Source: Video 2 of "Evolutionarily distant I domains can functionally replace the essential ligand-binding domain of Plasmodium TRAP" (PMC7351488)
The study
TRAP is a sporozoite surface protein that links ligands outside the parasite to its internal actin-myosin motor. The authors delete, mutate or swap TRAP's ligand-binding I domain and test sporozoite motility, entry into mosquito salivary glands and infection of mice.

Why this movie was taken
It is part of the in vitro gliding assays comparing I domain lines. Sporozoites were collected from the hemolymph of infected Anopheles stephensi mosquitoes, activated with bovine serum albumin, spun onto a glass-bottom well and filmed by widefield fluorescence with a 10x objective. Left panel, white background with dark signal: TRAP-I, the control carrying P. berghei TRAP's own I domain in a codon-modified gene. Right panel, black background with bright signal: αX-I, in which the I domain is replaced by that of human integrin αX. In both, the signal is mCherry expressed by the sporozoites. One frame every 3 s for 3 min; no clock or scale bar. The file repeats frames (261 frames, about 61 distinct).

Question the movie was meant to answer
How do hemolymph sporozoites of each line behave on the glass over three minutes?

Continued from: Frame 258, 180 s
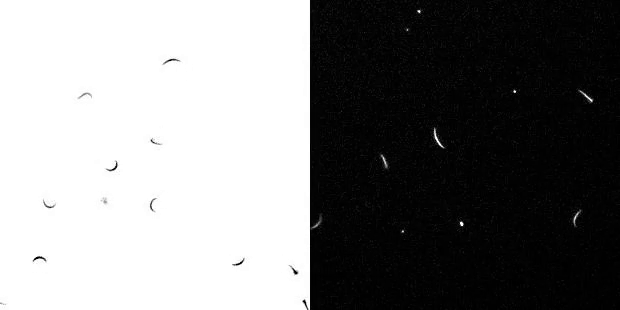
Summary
A sporozoite glides by gripping the glass with surface adhesins such as TRAP, pulling them rearward with its internal actin-myosin motor and releasing them. A curved cell doing this circles. Five TRAP-I sporozoites circled counterclockwise from 0 s to 180 s, each at a fluctuating pace; the two tightest completed about nine turns. A sixth, the left-edge cell, turned about 140° at 24–30 s, then tipped and rolled. It made about one full turn at 90–114 s, and had stalled by 123 s while lying flat. Other TRAP-I cells tipped, rolled or swung on partial attachments.

One αX-I sporozoite glided throughout and completed about 3.6 counterclockwise turns. It sped up from about 0.6 body lengths per 9 s at the start to about 1.2–1.3 from 54 s, and hesitated briefly at 105–111 s and 123–126 s. Traction therefore works with a human integrin domain in TRAP, although other adhesins may contribute.

Three other αX-I cells, the lower-left, upper-right and edge ones, shifted the same way while changing orientation, by about four, two and two to three body lengths. The glider's circle did not move with them, so they were probably floating just above the glass. The fifth stayed in place.

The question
The movie answers this partly. Many TRAP-I sporozoites glide in repeated counterclockwise circles, while others stall, swing or tip (0–180 s). One αX-I sporozoite also glides in circles, averaging about as many body lengths per second as the fastest TRAP-I cells. The other four αX-I cells do not glide; three probably float, as 0, 45, 90, 132 and 180 s together show.

The movie shows clearly that αX-I cells can glide productively. It cannot show whether they attach or start gliding less often: only five were seen, in one field. In other work, hemolymph sporozoites lacking TRAP together with a related adhesin did not glide productively [PMC8557484], so TRAP probably carries the αX-I glider's motion. Without a TRAP line lacking the I domain here, the integrin domain's own contribution remains unproven.

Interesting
1. Three αX-I non-gliders drift in a common direction. Failure may occur at attachment, before motor engagement. I am fairly confident of drift, but not that the I domain causes it: two TRAP-I non-gliders, the upper-left and lower-right ones, also ended one to two body lengths from where they began. Counting attached and floating cells after gentle flow, across many fields and with TRAP-deleted controls, would test this.

2. The αX-I glider roughly doubled its pace during the first minute, while its path changed little: about 62° of turn per body length at 0–27 s, 54° at 27–90 s and 65° afterwards. Adhesion turnover or motor output therefore probably rose, with only a modest tightening of the circle. The acceleration is clear, but it is one cell. Tracking speed and curvature in many cells, with interference reflection imaging of contacts, would show whether contacts changed as well.

3. Gliding is a state that cells enter and leave, and circlers change pace independently. The left-edge TRAP-I cell starts, tips, starts again and then stalls while lying flat. Adhesion release probably limits it, but motor failure would look similar. Traction force microscopy could distinguish them: a held adhesion should still bear force, whereas an idle motor should not.

